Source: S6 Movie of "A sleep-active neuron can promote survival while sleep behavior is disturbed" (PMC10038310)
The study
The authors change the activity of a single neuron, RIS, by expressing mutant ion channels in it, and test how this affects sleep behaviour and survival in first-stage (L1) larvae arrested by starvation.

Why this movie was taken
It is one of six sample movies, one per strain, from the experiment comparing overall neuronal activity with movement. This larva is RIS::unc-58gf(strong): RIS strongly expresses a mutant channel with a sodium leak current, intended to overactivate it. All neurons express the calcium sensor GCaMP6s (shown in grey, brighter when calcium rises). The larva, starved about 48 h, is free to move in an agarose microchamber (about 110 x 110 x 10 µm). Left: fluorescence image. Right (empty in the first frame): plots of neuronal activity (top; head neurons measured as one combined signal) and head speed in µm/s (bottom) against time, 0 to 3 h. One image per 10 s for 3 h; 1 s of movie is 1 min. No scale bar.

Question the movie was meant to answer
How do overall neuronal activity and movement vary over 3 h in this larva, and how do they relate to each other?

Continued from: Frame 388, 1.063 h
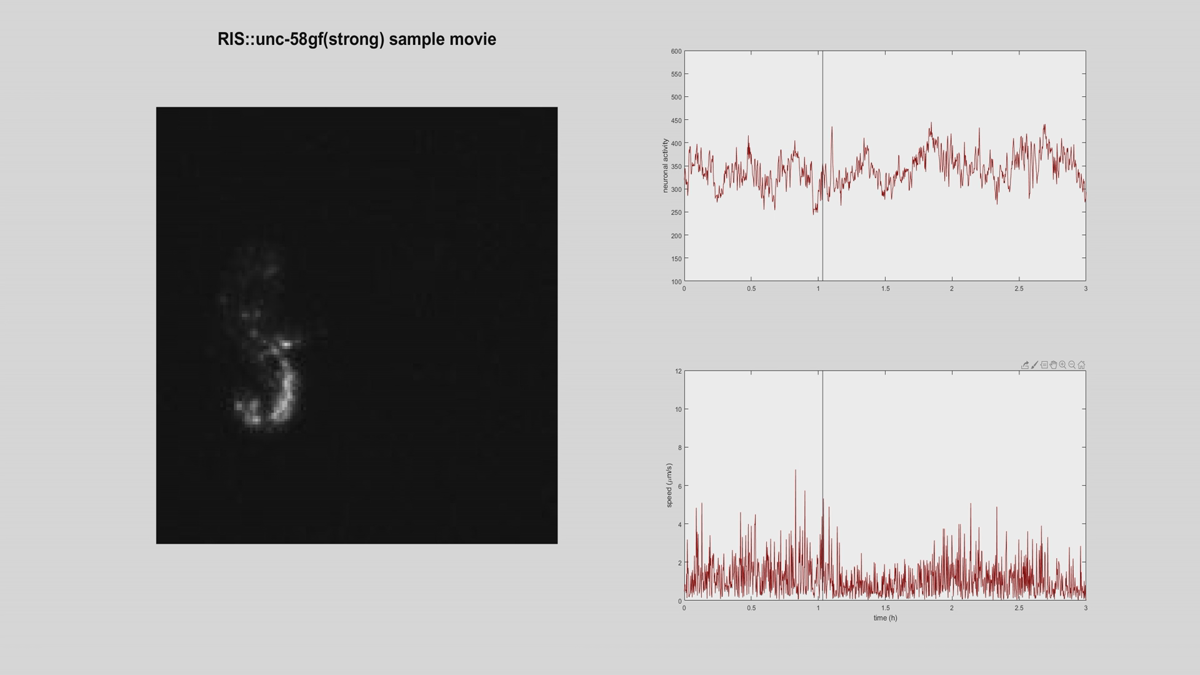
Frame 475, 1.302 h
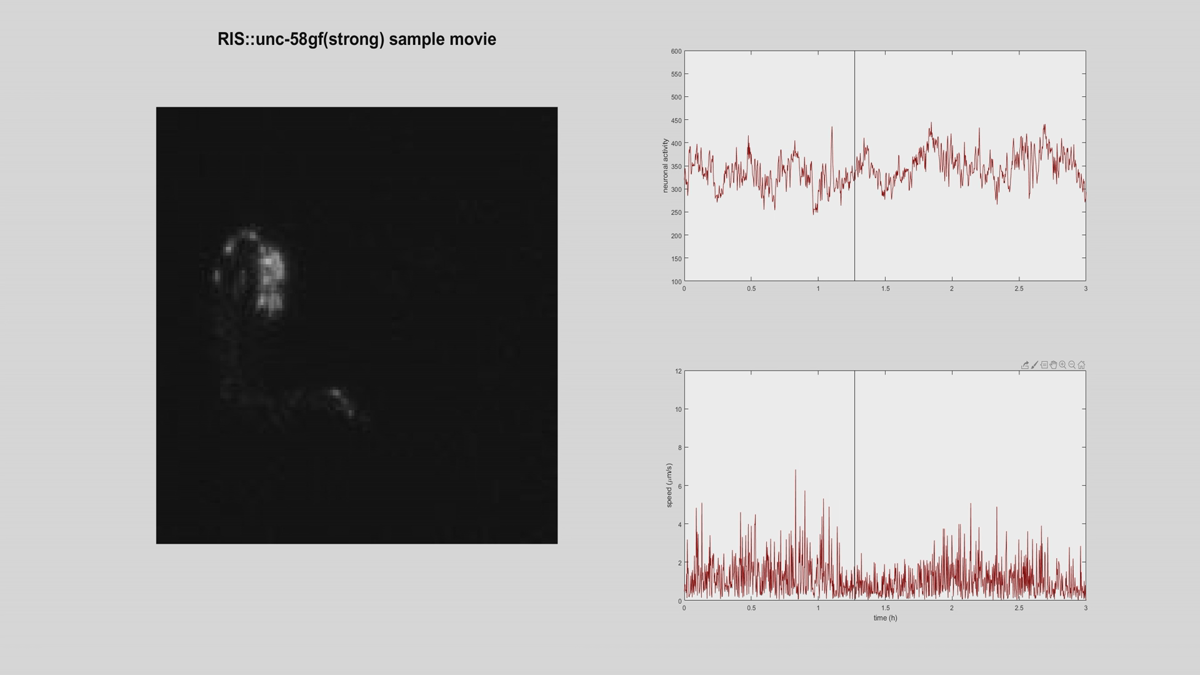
The larva's motor circuits shift from vigorous crawling to fast, low-amplitude shuttling without stopping. The body first coils and uncoils, then the head backs around the loop's far end and up the other side (about 1.09–1.11 h). From about 1.12 h the body settles into a hook with the tail out. There the head slides forward and back along the inner side, usually changing direction within a minute, with the tail moving in step, so the hook hides steady alternation between small advances and retreats.

Head speed drops after about 1.16 h and mostly stays below 2 µm/s. Head calcium spikes briefly to about 435 near 1.1 h as the curled head backs around the far bend, falls to about 265–320, then climbs to roughly 345 by the cursor (about 1.27 h). The spike could be reversal-linked calcium, though the tight curl may also bring more neurons into focus. A sleep bout should bring low network activity together with stillness; here activity recovers as movement stays weak, so this looks more like quiet wakefulness.

In other work, RIS can also slow or stop locomotion in awake worms (PMC6736843). Its leak might contribute here, but starved larvae may slow for other reasons, and RIS remains unresolved.

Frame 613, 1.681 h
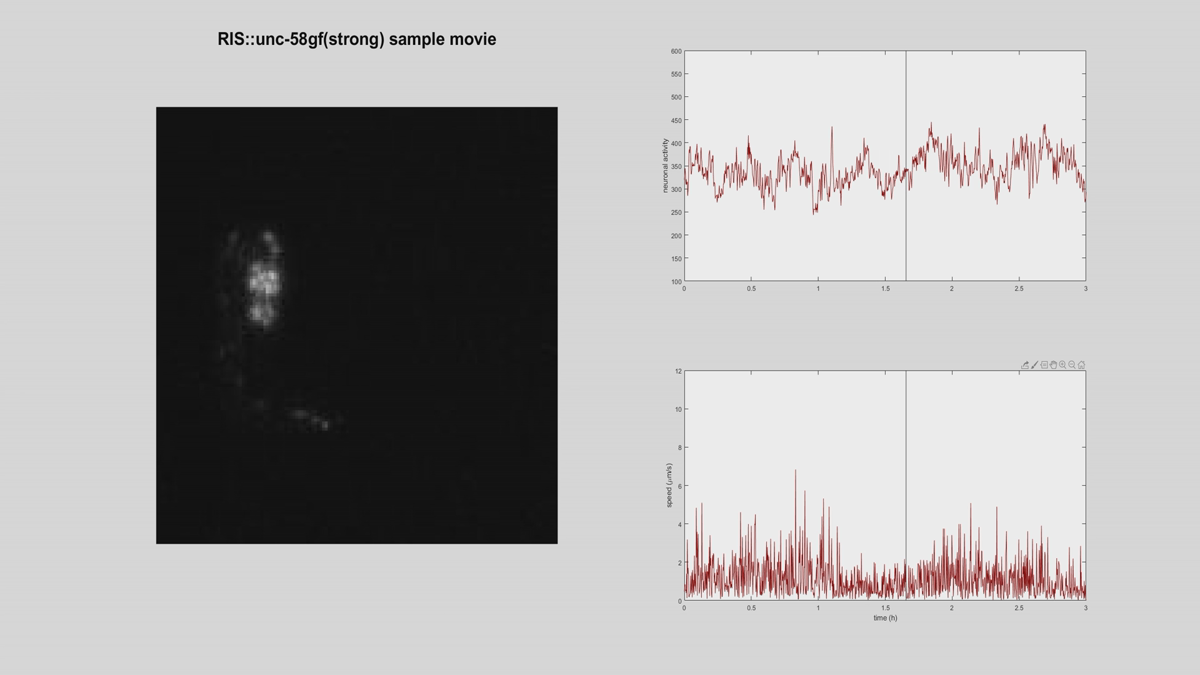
The larva's motor circuits stay in a low-output state for over 20 minutes, holding one hooked posture but never settling. The head shuttles forward and back along the inner side, usually turning within a minute, and the tail slides in and out with it. Its displacement is about half that of the rest of the recording, and no two-minute stretch is still.

Head calcium peaks near 410 around 1.35 h, falls to about 280 near 1.5 h and recovers to roughly 335 by the cursor (about 1.65 h). Head speed mostly stays below 2 µm/s. The dip during weak movement is a candidate for brief sleep, but it is no deeper than dips during vigorous crawling and the shuttling continues, so quiet wakefulness remains likelier. RIS's leak could contribute to the slowing without silencing the network.

One tail neuron brightens about threefold at 1.42 h and stays raised, with a partial dip near 1.47 h, until about 1.55 h, while its neighbours stay dim. It is somewhat brighter when the head is drawn back, but it stays bright through advances too. So posture or focus explains only part of it, and the cell probably holds raised calcium for many minutes while the head sum falls. That is unlike the brief all-or-none spikes of the tail's defecation motor neuron DVB in other work (PMC9120479).

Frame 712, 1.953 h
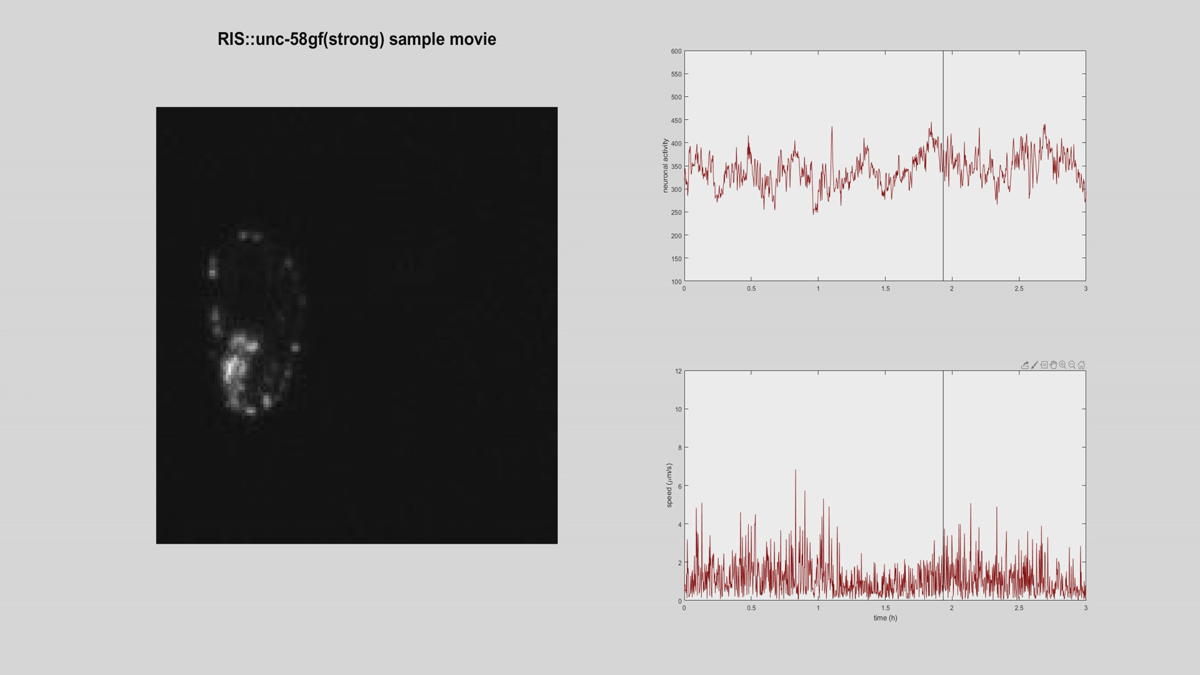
The larva's motor circuits leave the quiet state and return to vigorous crawling as head calcium climbs. The hook first makes small back-and-forth shifts. Near 1.86 h the head runs down the inner side to the far end, then the body closes into a loop with the head back at the top, and by about 1.93 h the head has backed down to the loop's other end.

Head calcium rises gradually from about 335 to a peak near 445 around 1.85 h, then eases. Head speed also grows, but its larger peaks come as calcium crests, so rising network arousal probably precedes the full locomotor bout. RIS's chronic leak does not prevent this switch. Ventral cord motor neurons stand out more in the loop, consistent with locomotor calcium, though body roll could contribute.

A tail neuron brightens again for about one and a half minutes near 1.70 h. It is brightest with the head drawn back but stays raised as the head advances and retreats, so backing alone does not explain it. Whether this is the same cell as before is likely from its position but not certain.

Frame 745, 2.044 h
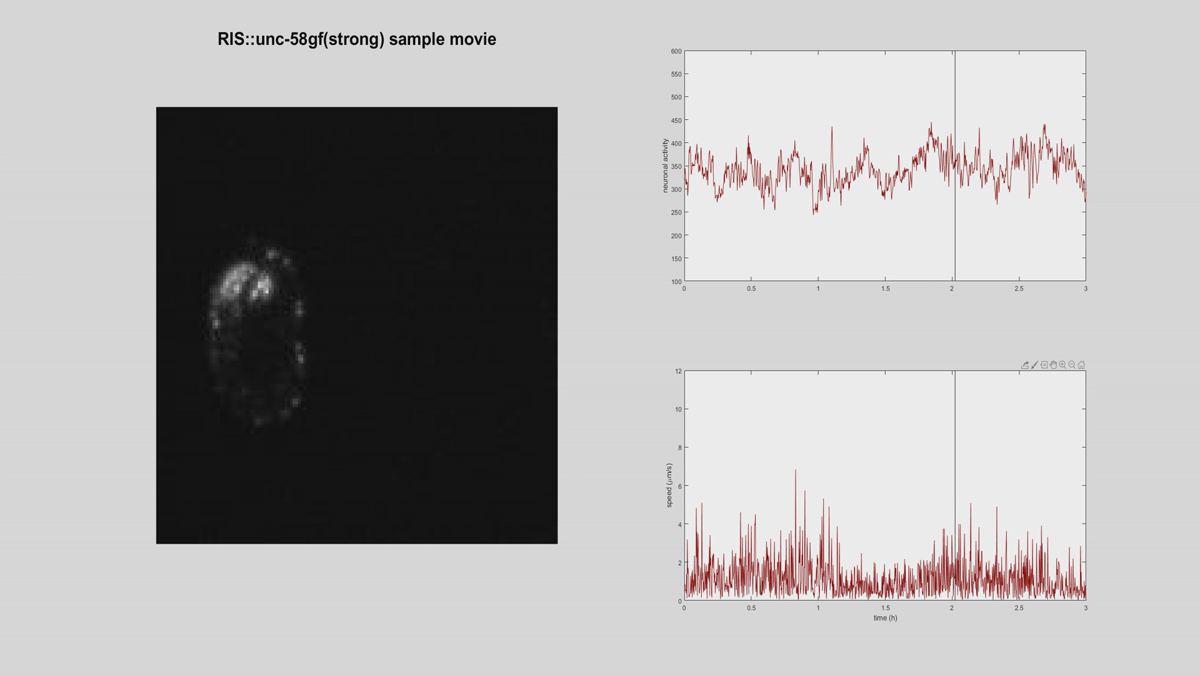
The larva's motor circuits alternate short advances and retreats and then drive one sustained reversal, so it remains awake just after the calcium crest. The head first swaps between the loop's ends and the tail swings out, is drawn in, and the head advances along the outer side once more. It then slips back to the far bend and holds there for well under a minute. From about 1.99 to 2.01 h it withdraws around that bend, up the opposite side and over the top, with the nose trailing throughout. That is most of a lap backward in under two minutes, followed by a short advance and another small retreat. The A-type motor neurons proposed earlier probably stay engaged during this run.

Head calcium fluctuates between roughly 305 and 420 without collapsing, and its high point here, near 1.99 h, comes as the head backs around the bend; head speed peaks near 3–4 µm/s. High network activity and active movement therefore persist together after the quiet phase. The chronic RIS leak imposes no lasting stillness here, though RIS's own output is still unresolved.

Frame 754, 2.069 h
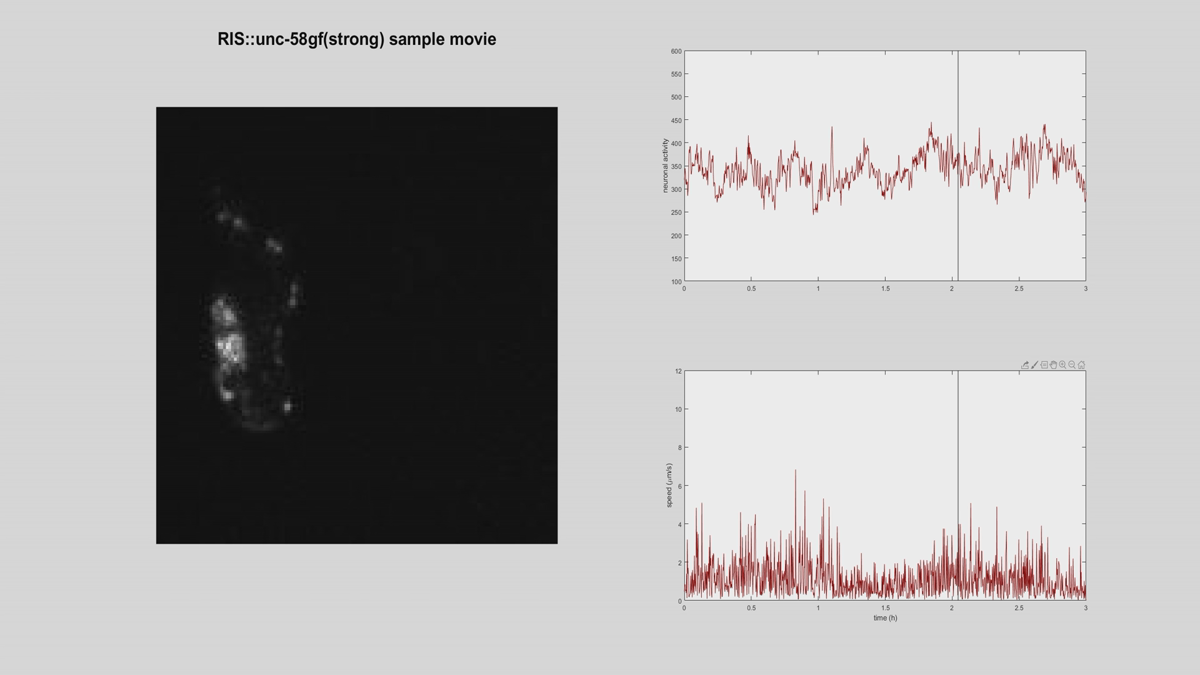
The larva's motor circuits switch quickly between directions, from a slight back-up to a forward surge and then a longer reversal, so it remains awake. The head first eases backward around the loop. Within about ten to fifteen seconds it advances nose-first over the bend and down the other side, with the tail drawn along behind. It then withdraws back over the bend, and the tail slides out of the loop, nearly straightening. The last views barely differ, perhaps a momentary hold.

These alternations probably reflect competition between the forward and backward command circuits proposed earlier. In other work, RIS can also slow or stop locomotion and promote reversals in awake worms, so its leak might bias these switches, but nothing here shows its activity.

Head calcium fluctuates around 340–400 while head speed peaks near 4 µm/s, so brisk movement again accompanies fairly high network activity, and calcium shows no lasting fall as direction changes.

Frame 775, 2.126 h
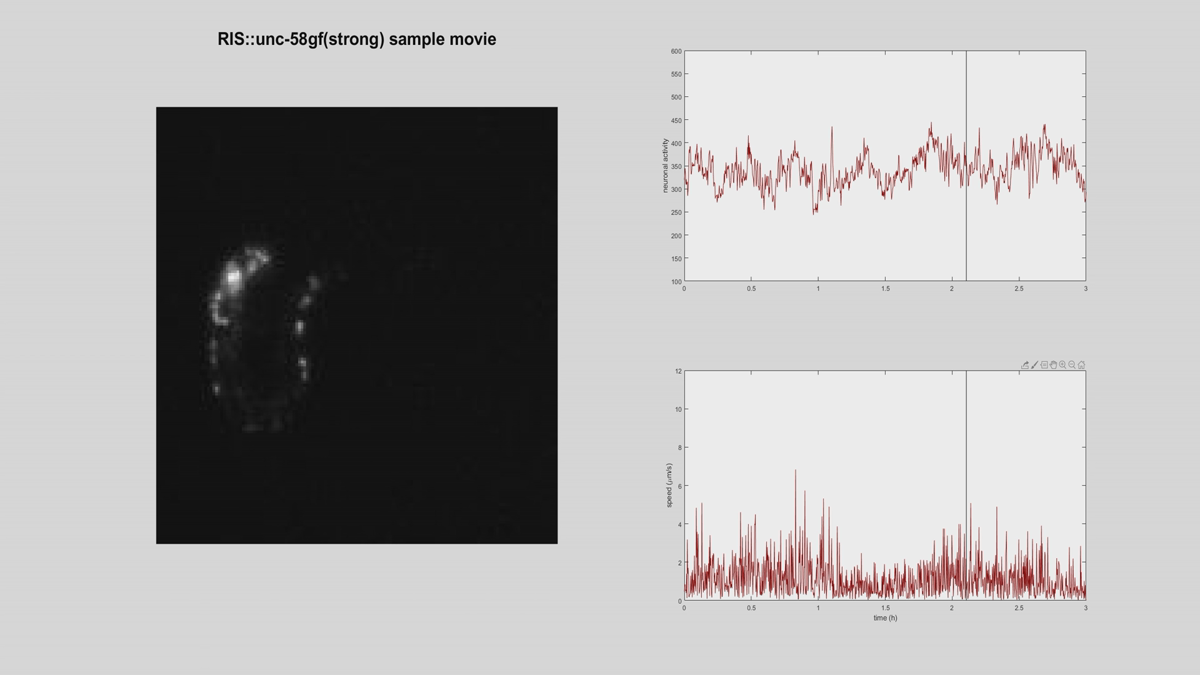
The larva's motor circuits drive a brief forward move and then a long reversal that carries it almost once around its own loop, so it is awake and vigorous. The head first advances nose-first and draws the tail in. It then backs up, nearly holds for under a minute, and retreats through the bend, along the opposite side and over the top, with the nose trailing and the tail leading. This repeats the backward run seen near 2.0 h, so long reversals around the loop are a recurring part of this larva's behaviour.

Probably the A-type motor neurons stay engaged by AVA and related command cells. A few head neurons brighten as the head rounds the bend, perhaps reversal-linked calcium, though crowding or focus could do the same.

Summed head calcium moves between roughly 300 and 400 near the cursor (about 2.10 h), with a brief rise to about 400 as the head passes the bend. The RIS leak neither stops nor shortens this reversal visibly.

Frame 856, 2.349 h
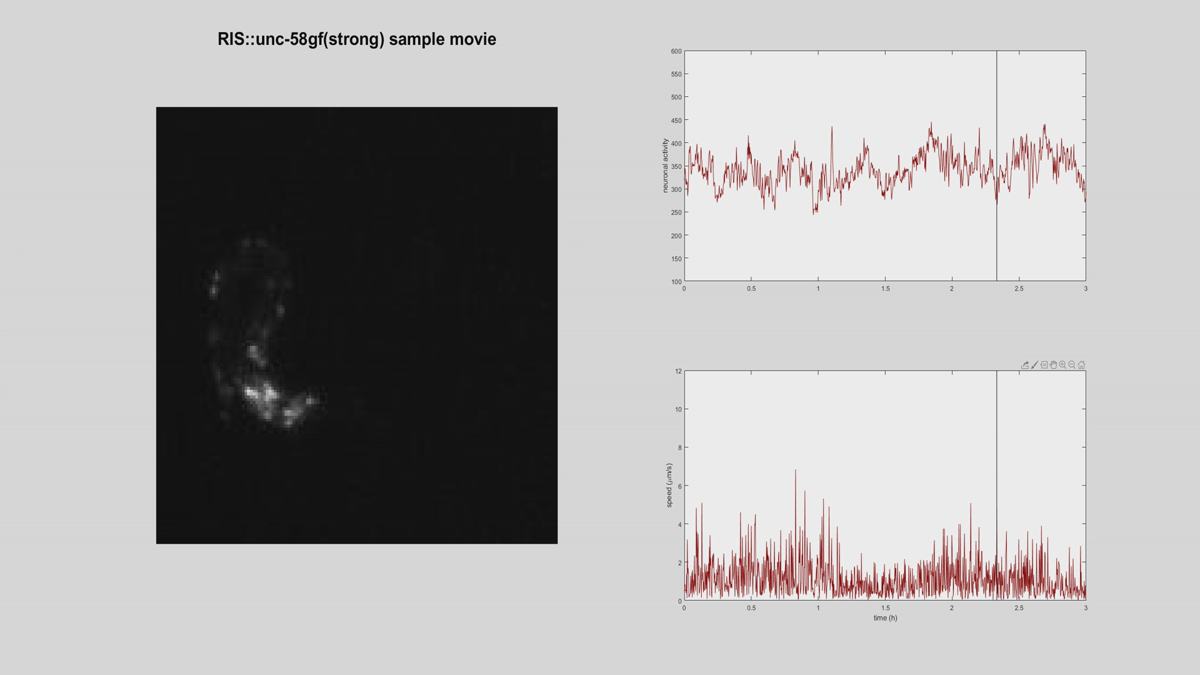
The larva's motor circuits shuttle it back and forth along its loop and drive another full reverse lap, so it stays awake as head calcium later falls. Near 2.14 h the head runs forward to the far end and is pulled back to the top, both within about forty seconds, one of the faster moves of the second half (about 5 µm/s). The body then lies open with the tail far out for under a minute. From about 2.17 to 2.21 h the head backs down the outer side, around the bend and up the inner side to the top, nose trailing. It runs forward until the nose points out of the loop, retreats, hovers at the top for several minutes, and finally covers the same distance forward again in under a minute.

Head calcium spikes to about 430 near 2.2 h, as the curled head backs around the bend, then sinks to roughly 265 around the cursor (about 2.33 h), where head speed peaks near 5 µm/s. This is the clearest uncoupling yet: a deep calcium dip with fast movement, the opposite of sleep. The spike could mean that reversal-related neurons are active in the lap and less so in the forward run, though head curl and roll could also change the sum. If RIS's leak contributes to the dip, it does not stop locomotion.

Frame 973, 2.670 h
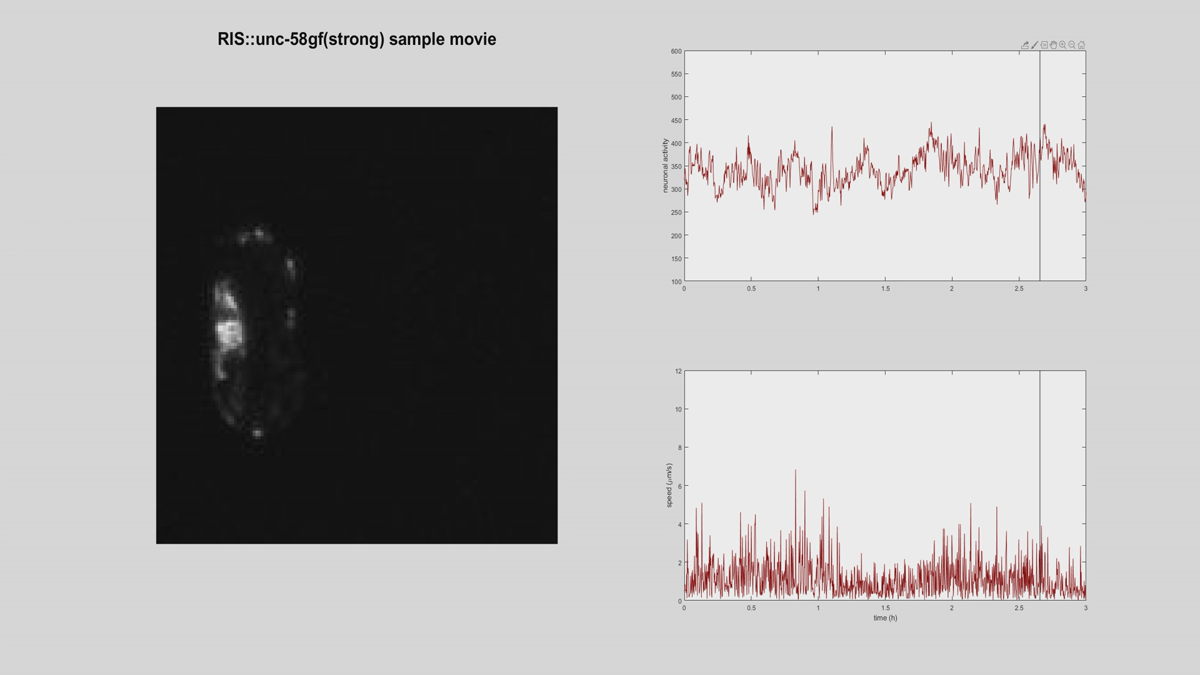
The larva's motor circuits keep it awake and shuttling around its loop while its head network recovers from the 2.33 h calcium dip. The head moves to the loop's opposite end and then to its side, with the tail extended. It eases forward as the tail draws in, appears at the near end around 2.55 h, and finally bends inward before swinging back to the side. It faces the same way around the loop throughout, so the order fits alternating backing and advancing, though minutes between views could hide extra switches. The last few minutes show mainly head and neck bending with little travel.

Head calcium climbs unevenly to around 400, drops briefly to about 280 near 2.6 h, then rebounds to roughly 370 at the cursor (about 2.66 h), where a few head neurons look brighter. Head speed still peaks at 3–4 µm/s with no sustained stop, so this short dip also looks unlike sleep. The network probably remains aroused despite RIS's leak; head bending may contribute to the fluctuations, and RIS's own output remains unknown.

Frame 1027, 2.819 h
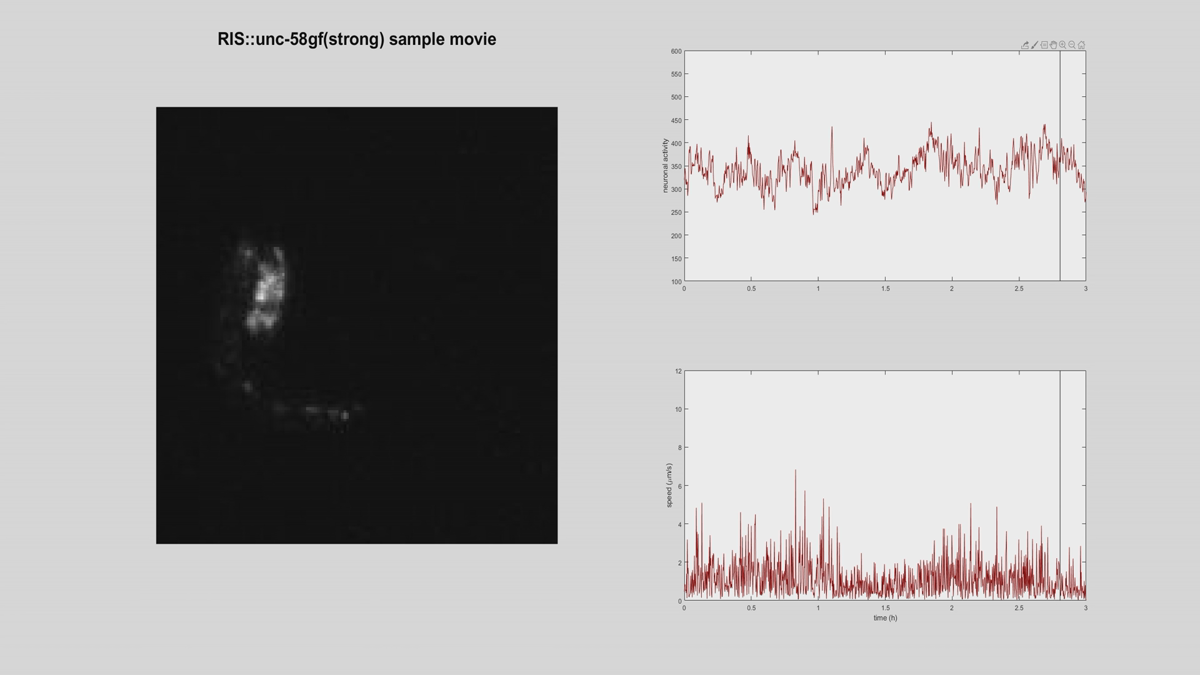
The larva's motor circuits first drive a forward run, then alternate backing and advancing along a hooked path, so it remains awake as its head speed declines. The head leads over the bend and down the inner side while the tail follows and is drawn in. Near 2.74 h the head has withdrawn with the tail pushed out; it advances again, nearly holds for about a minute and a half, then backs up once more. Head and tail shift together along the body's path, which fits switching between the forward and backward command circuits better than head bending alone, though brief switches could be missed.

Head calcium peaks near 440 at about 2.69 h, during the run, then eases to roughly 350–400 by the cursor (about 2.81 h), while head speed falls mostly below 2 µm/s. Arousal is probably waning, as in the earlier quiet phase, but calcium stays too high and movement too persistent for sleep. RIS's leak might help slow the larva; starvation or spontaneous state changes could do the same.

